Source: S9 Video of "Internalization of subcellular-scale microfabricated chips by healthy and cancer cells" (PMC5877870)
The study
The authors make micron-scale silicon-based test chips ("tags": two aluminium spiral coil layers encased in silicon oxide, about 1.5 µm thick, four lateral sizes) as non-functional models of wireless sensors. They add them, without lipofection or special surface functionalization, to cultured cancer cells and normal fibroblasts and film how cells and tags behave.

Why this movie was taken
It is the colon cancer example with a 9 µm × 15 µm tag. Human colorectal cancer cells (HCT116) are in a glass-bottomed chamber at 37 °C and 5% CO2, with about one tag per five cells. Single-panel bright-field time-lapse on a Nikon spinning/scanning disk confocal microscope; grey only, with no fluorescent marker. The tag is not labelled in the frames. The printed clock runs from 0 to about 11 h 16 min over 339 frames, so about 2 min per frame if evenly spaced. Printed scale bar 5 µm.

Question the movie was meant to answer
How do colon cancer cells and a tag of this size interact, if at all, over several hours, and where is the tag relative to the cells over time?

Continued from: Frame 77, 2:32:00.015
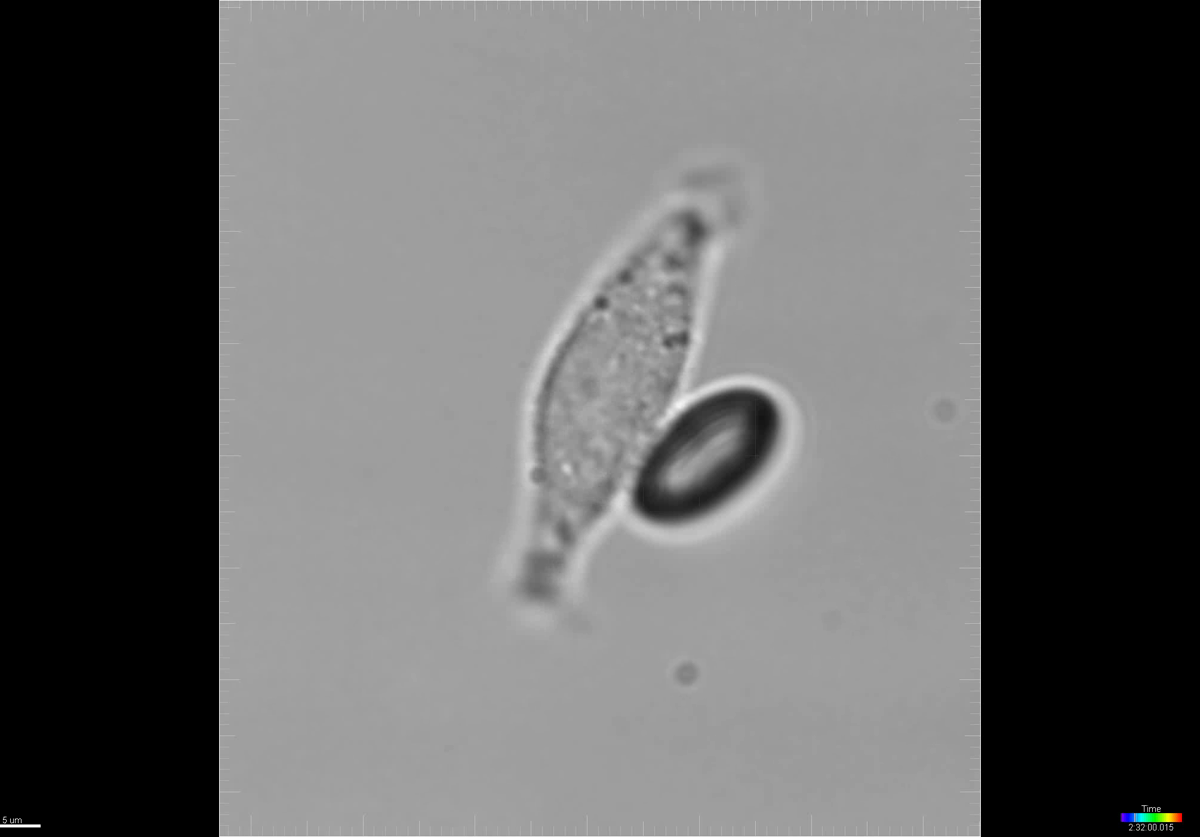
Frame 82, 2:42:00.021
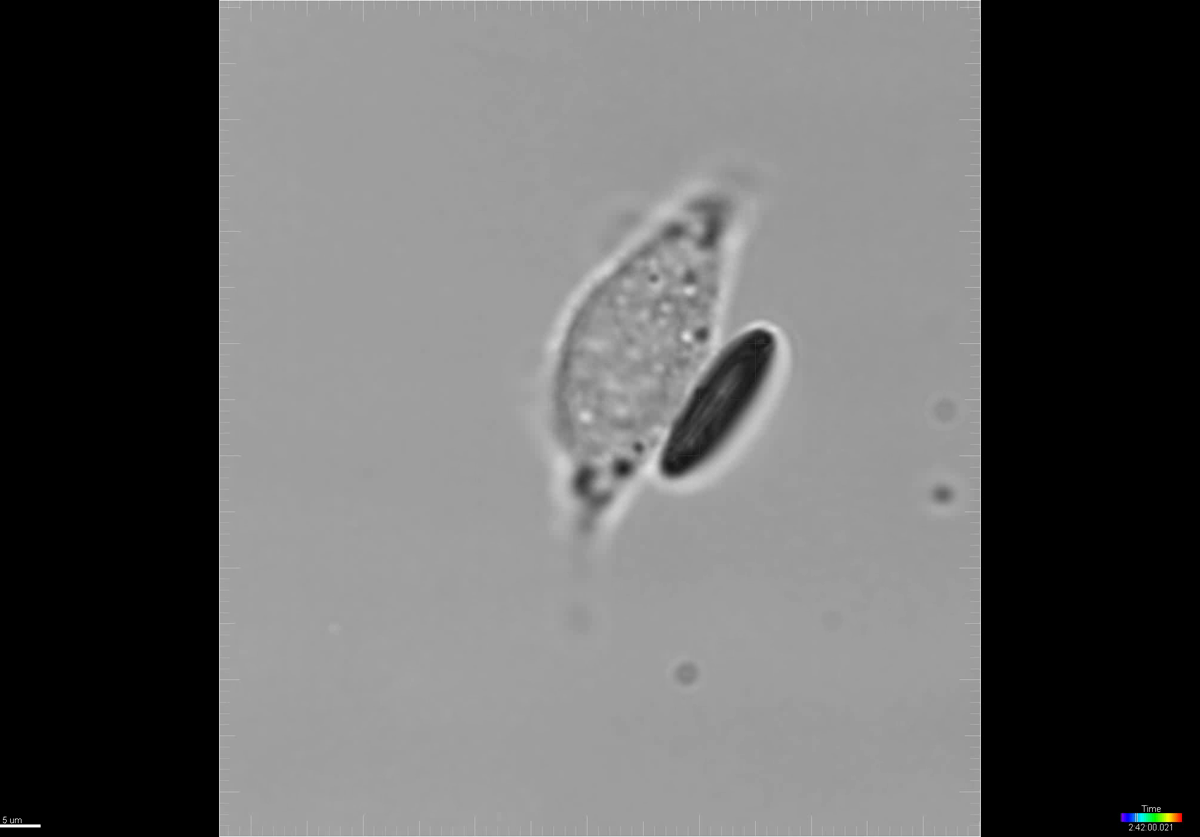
The HCT116 cell carries the tag along and draws its broad face up against its flank. The tag's centre moves about 5 µm in the direction of travel over 10 min, more than the cell body and well beyond the 2 µm gained by the front. It moves in steps, largely pausing between 2:36 and 2:40. By 2:42 it has swung a further 15° or so toward the cell's axis and its apparent width has fallen from about 8 to 5 µm, as expected if it is tipping onto its edge. Such tipping against gravity fits adhesion spreading along the contact, probably through integrins and cortical tension; lifting by the cell's curved side could contribute.

From about 2:36 the tail retracts roughly 7 µm, so the cell shortens and broadens while its front ruffle fades. Rear adhesion release and actomyosin contraction probably drive this, and may help haul the attached tag forward. Sustained contact and co-movement now favour real attachment over brief pushing, but the tag still lies beside the cell, with no membrane visibly enclosing it.

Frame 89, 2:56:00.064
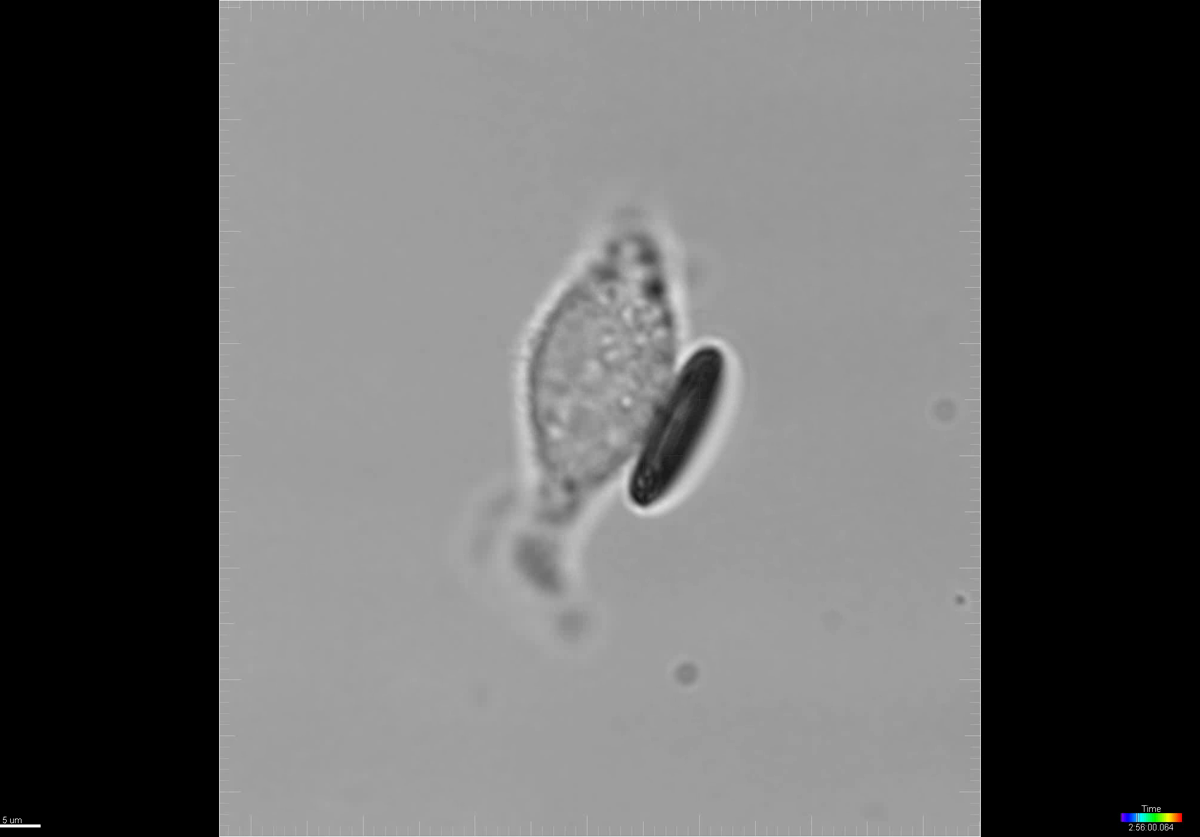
The HCT116 cell takes the tag with it as it draws in one end and extends the other. By 2:48 the pole farther from the tag has withdrawn about 7 µm, probably by adhesion release and actomyosin contraction. At the opposite pole a faint ruffle appears and by 2:52 gives way to a narrow cytoplasm-filled process with a broad soft fringe. Its blur at 2:56 suggests part of it lies at another height, perhaps lifted off the glass.

The cell body and tag centre both shift about 4 µm, mostly by 2:52. Part of this movement carries the cell sideways, away from the tag, yet the tag follows, so pushing cannot explain it. This is the strongest evidence yet for attachment, probably through adhesions linked to the cortex.

The tag still rocks by roughly 10°, so the bond allows pivoting, and its narrow outline fits a tag held on edge. It remains beside the cell, with no membrane visibly enclosing it.

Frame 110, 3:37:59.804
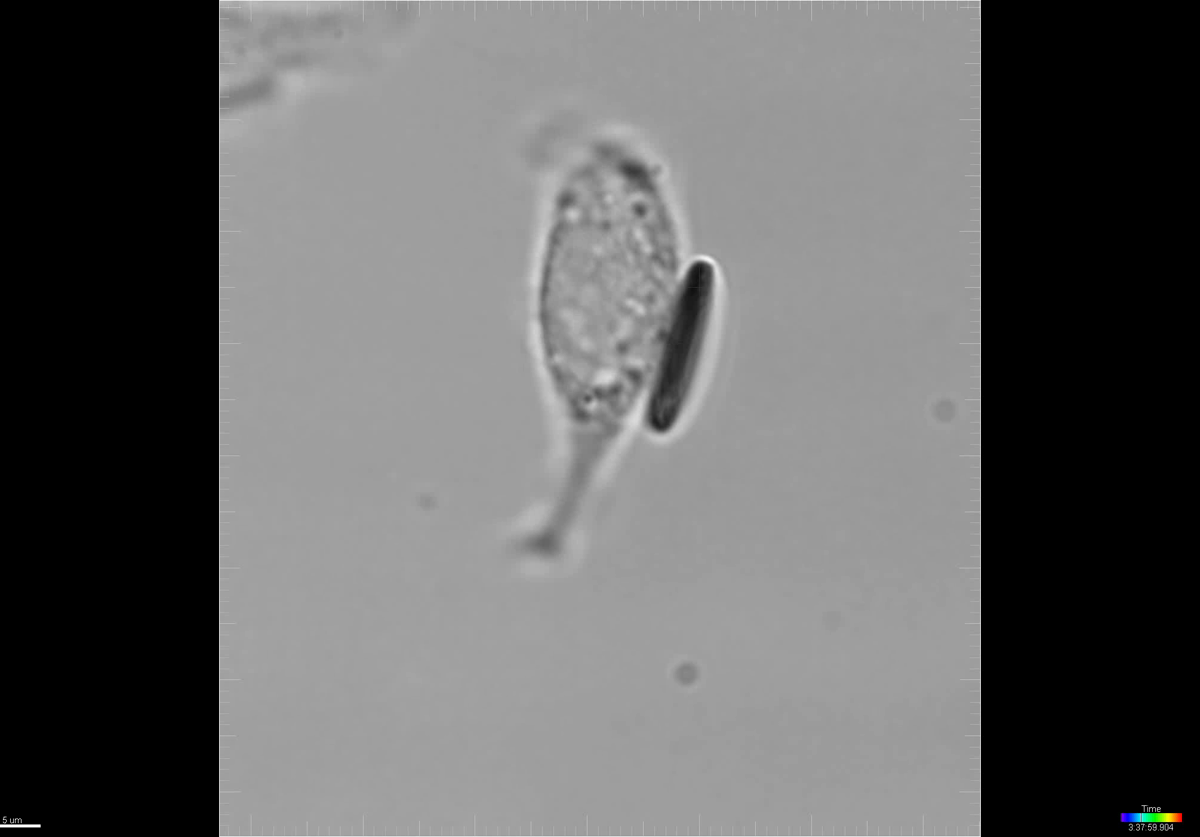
The HCT116 cell reverses direction and takes the tag with it both ways. Until about 3:12 the body flows some 8 µm into the process it had extended, and the tag follows by about 7 µm. Before that leg ends, from about 3:04, the opposite pole puts out a ruffle and then a cytoplasm-filled process, so for some minutes both poles protrude and the body is stretched between them. From about 3:16 to 3:38 the body moves roughly 15 µm into the new process, bringing the tag back about 14 µm. The former front becomes a thin tail with a splayed tip, probably held by residual adhesions. Small GTPase signalling probably moved actin assembly to the new front and contractility to the new rear.

Being carried through a reversal strongly supports attachment over pushing or drift. The tag shows a broader face during the first leg, then turns about 10° toward the cell's axis and becomes nearly edge-on, perhaps because contact tightened. It remains against the flank, with no visible enclosure. Another cell, probably, has begun entering the field but does not touch this one.

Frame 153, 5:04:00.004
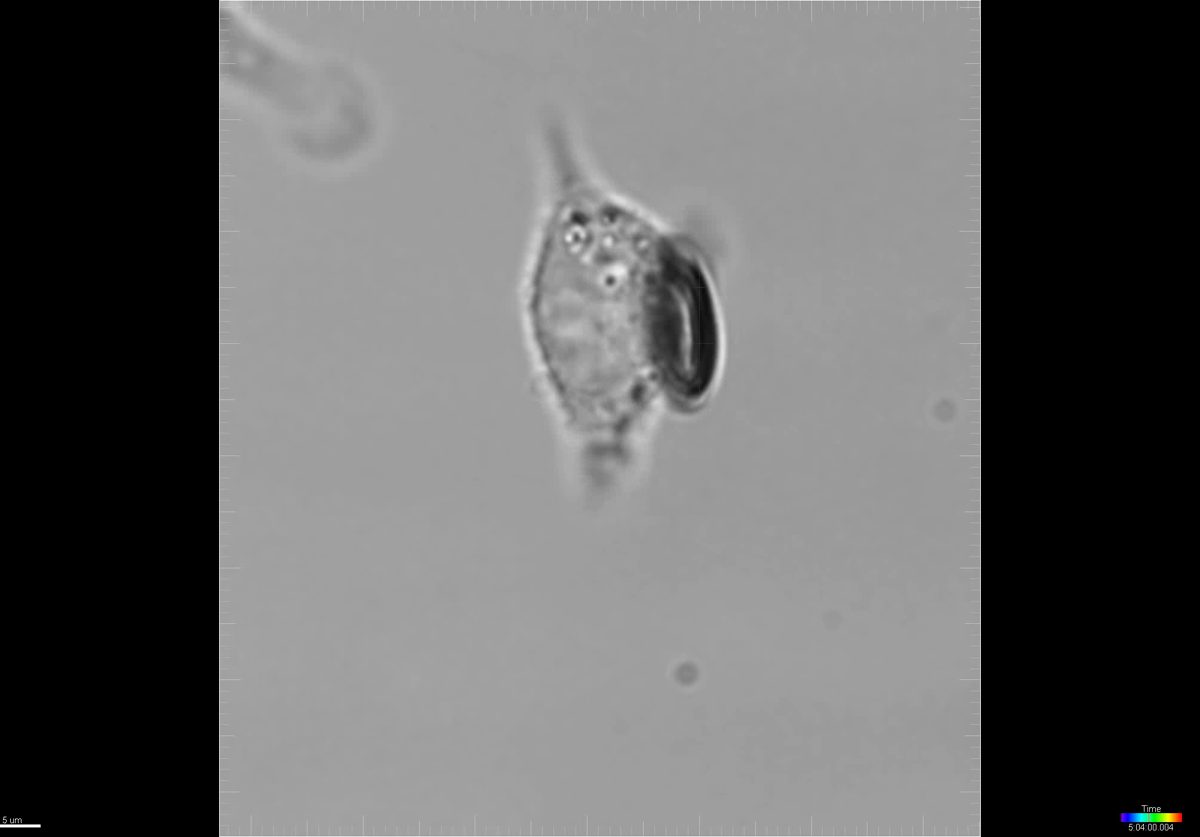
The HCT116 cell stops travelling and works the tag into a closer seat on its flank. Between about 3:52 and 4:06 its long tail withdraws and the body rounds up, probably as rear adhesions fail under actomyosin tension; the tag shifts with it by about 7 µm, leaning off its edge for a few minutes before tipping back. The body then drifts back by about 5–7 µm with the tag, leaving a thin process behind and putting out soft ruffles at the opposite pole. With both poles active and neither dominant, cell and tag make little net progress.

By about 4:06 contact runs along most of the tag's length. From 4:20 the tag leans off its edge again and stays so, exposing more of its face, and its inner side overlaps the cell margin. Spreading adhesions and cortical tension probably hold it there. A faint fringe beyond one end of the tag could be an early membrane ruffle reaching around it, or defocus. Overlap might mean above, beneath or partly enclosed, so uptake remains unproven; the outer side still projects. The vacuoles clustering near one pole may be endosomes or macropinosomes. The neighbouring cell extends a blunt, lobed process without touching.

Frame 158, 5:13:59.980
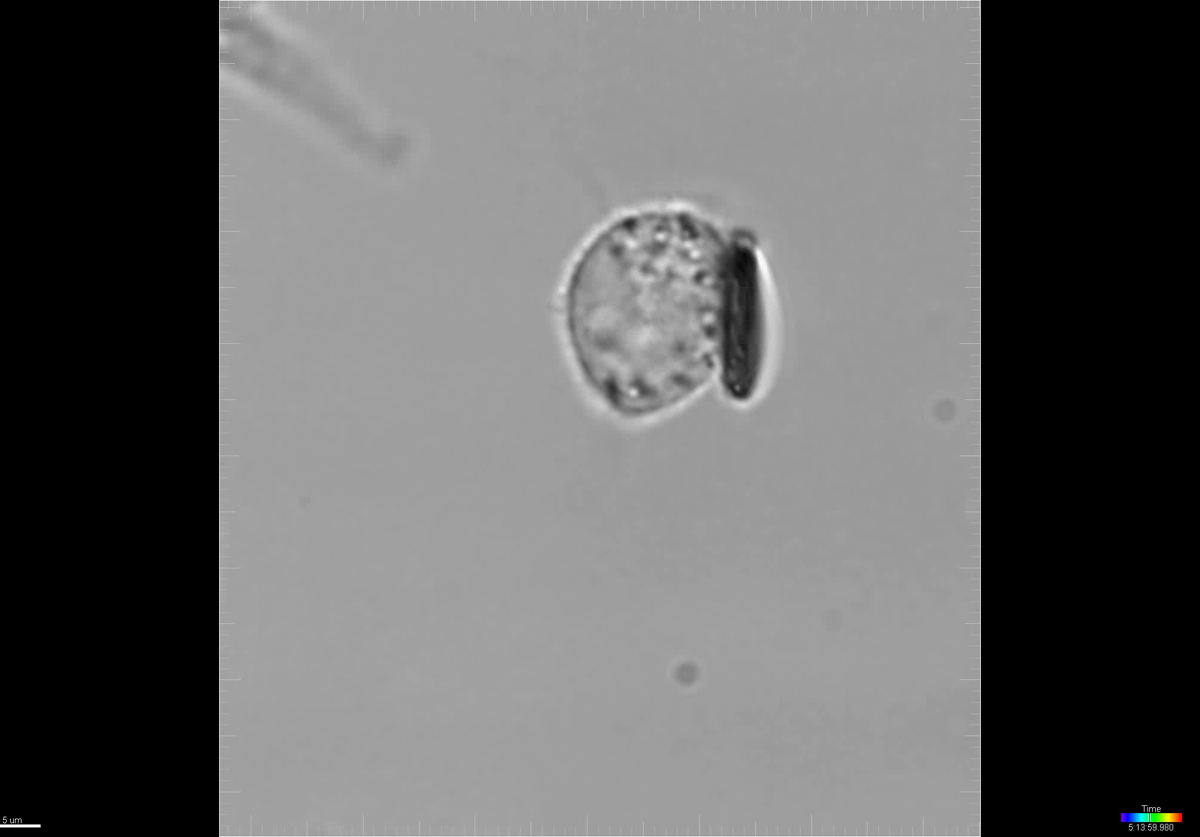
The HCT116 cell pulls in both processes and rounds up, keeping the tag clamped to its flank. Over 10 min its length falls from about 36 to about 19 µm. The process with the ruffling end withdraws progressively, while the opposite one thins by 5:08 to a faint strand resembling a retraction fibre. Adhesion release and rising actomyosin cortical tension probably drive this. It could be a transient contraction like the earlier rounding, or the start of mitotic rounding, but no chromosomes are discernible to decide. Vesicles redistribute around the periphery, including along the contact.

The body shifts roughly 4 µm toward the tag's side and the tag moves with it by about 5 µm, so the body could be pushing here. By 5:08 the tag has tipped back onto its edge, probably because the rounding flank turned it through their shared contact. Much of the earlier overlap disappears, arguing against engulfment then. The fringe at the tag's end shrinks to a small cap, perhaps residual membrane; the bright outer rim is probably refraction.

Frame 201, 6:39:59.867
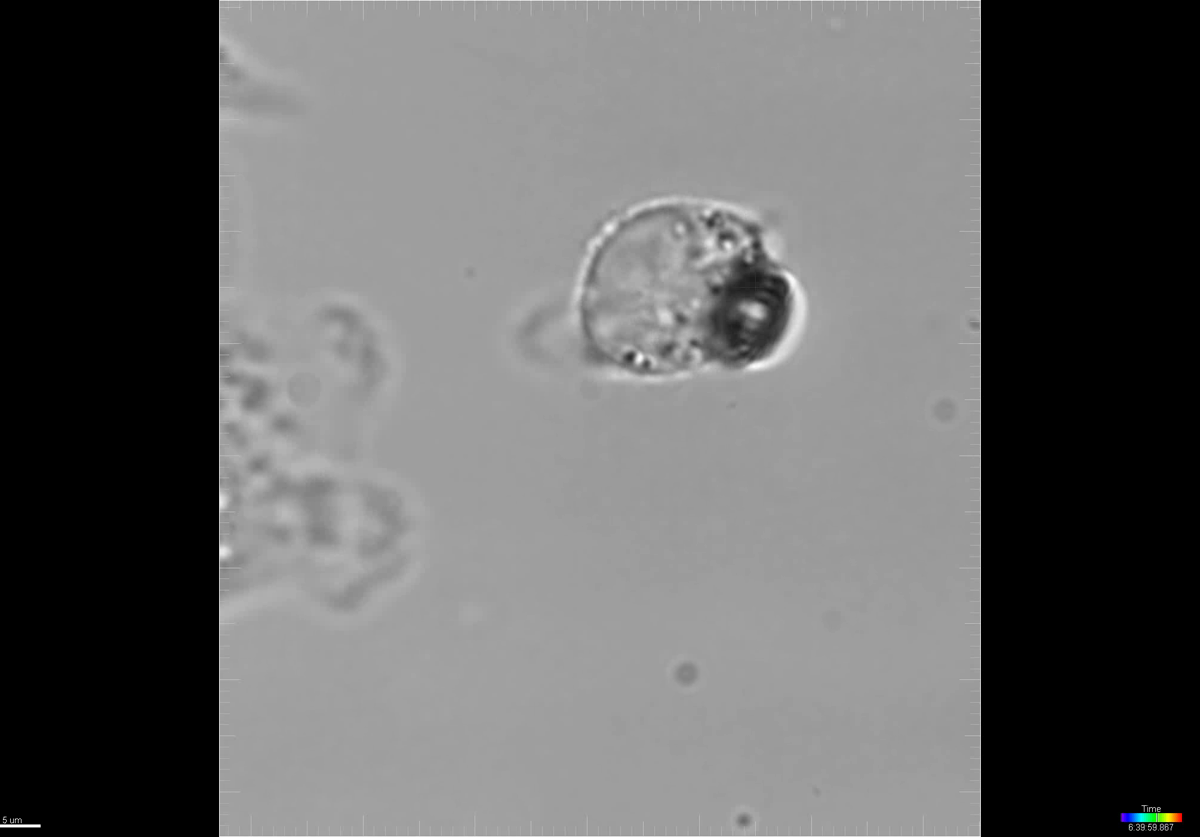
The HCT116 cell stays rounded and turns the tag steeply on its flank while drawing it into the body's outline. Until about 6:00 the tag remains nearly edge-on, though its overlap with the cell margin grows. It does not sit still: it first leans about 10° one way, then swings gradually back through some 35° by about 6:28, roughly 10° of it after 6:00. Its apparent length holds near 15 µm until about 6:04, then falls to about 12 µm by 6:28. By 6:40 it is a compact profile about 10 µm long, overlapping the cell, as expected if its long axis tips out of the focal plane. Spreading adhesions and cortical actin flow probably turn it through the shared contact; ruffles at its end may help.

The snug fit could be early membrane wrapping, but the bright outer rim may be refraction, so uptake remains unproven.

Vesicles gather toward the tag, leaving a smooth region opposite that is probably the nucleus. Nearly 90 min without a furrow weakens the mitotic-rounding idea. A soft lobe now protrudes opposite the tag, perhaps a renewed lamella or a bleb. A neighbouring cell spreads broad lobes into the field without touching.

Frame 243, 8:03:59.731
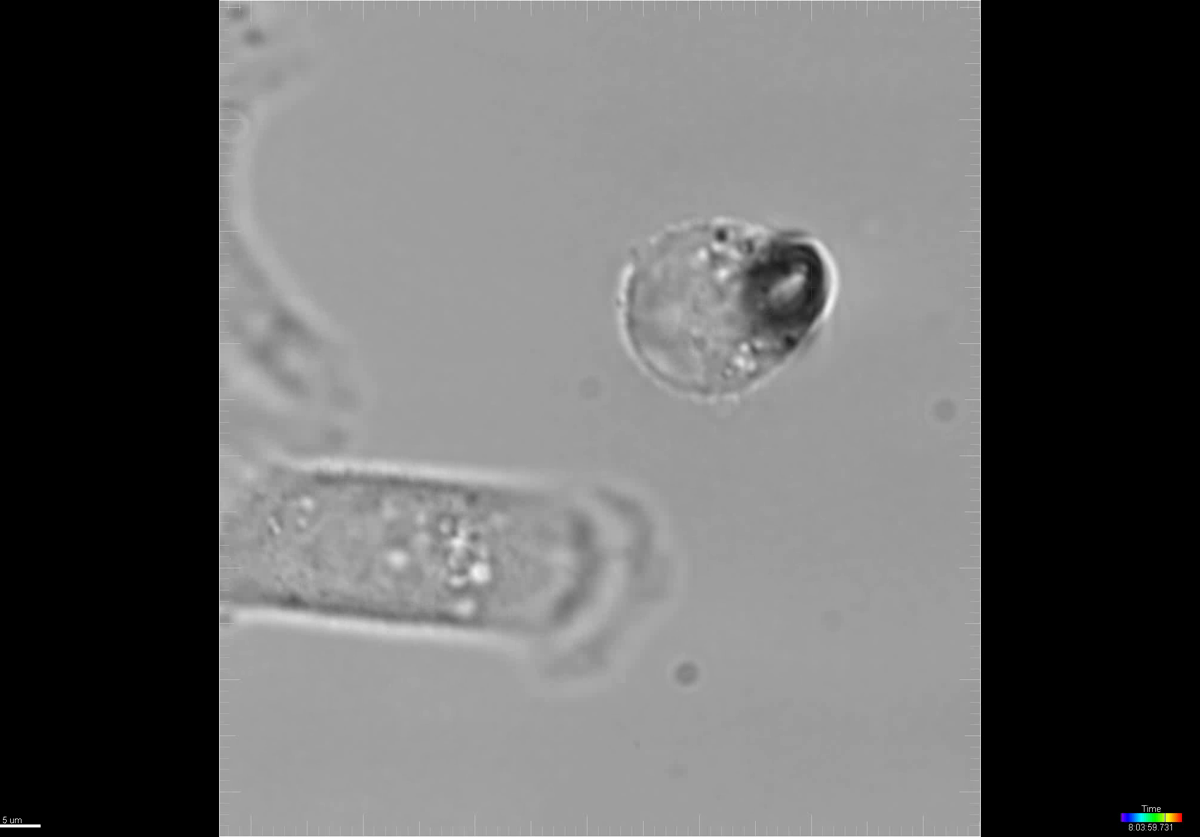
The HCT116 cell now probably wraps its surface around the tag. By 6:54 the tag has swung about 30° further in the plane but still projects from the flank, with a notch where its end meets the cell margin. By 7:10 it has turned steeply and the notch is closing, and by 7:22 it sits inside a tapered outline that runs smoothly past it. A thin grey crescent beyond its outer side around 7:50 resembles a covering sheet of membrane and cytoplasm, so refraction alone explains the fit less well. Actin-driven protrusions following adhesive contact, as in phagocytosis or macropinocytosis, could produce this. The crescent comes and goes: a bright rim flanks the tag around 7:40 and again by 8:04, when the tag lies at the margin, so complete, sealed uptake is not established.

The opposite lobe is gone by 6:54, and cell and tag then wander by only about 5 µm. The margin becomes finely roughened, probably by small blebs or membrane folds. Almost three hours rounded without a furrow makes ordinary mitosis unlikely. A neighbouring cell advances about 20 µm behind a broad lamella without touching.

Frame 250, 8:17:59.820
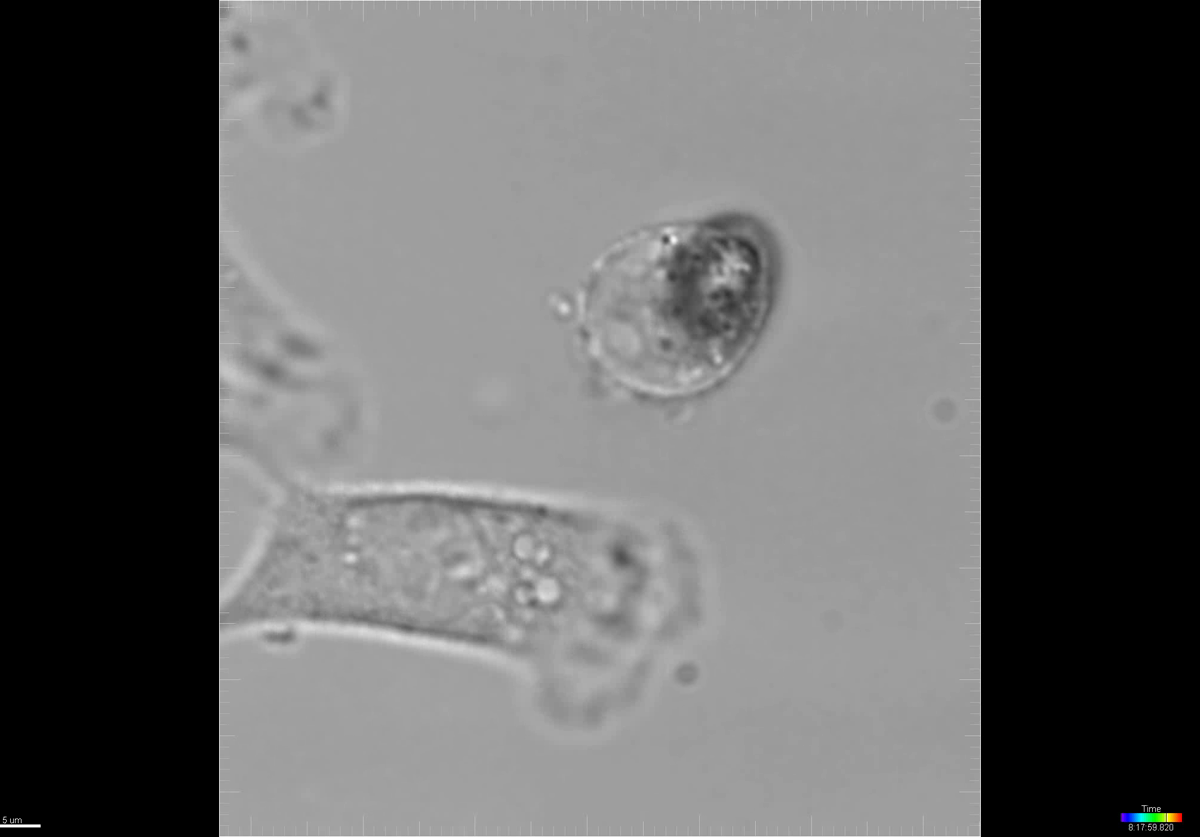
The HCT116 cell draws the tag deeper into its outline, and cytoplasm now appears to lie across it. Over 14 min the cell body shifts about 4 µm away from the tag's side while the tag shifts about 6 µm, so the tag moves inward by roughly 2 µm relative to the cell. The hard outer rim fades by about 8:12, and granules appear over the tag. By 8:18 the cell's thin margin runs continuously around its outer side, with only a soft dark crescent beyond. This strengthens the case for wrapping, probably by actin-driven membrane spreading and cortical tension. Still, the whole cell's margin softens at the same time, so the focal plane has shifted relative to the cell; the crescent could be defocused tag above or below it, and sealed uptake is not proven.

At the opposite pole a small bump grows into a few beads just outside the margin, perhaps blebs or shed membrane. The neighbouring cell's vesicle-filled body advances about 6–7 µm, its ruffle only about 3 µm, and its rear narrows; the two cells still do not touch.

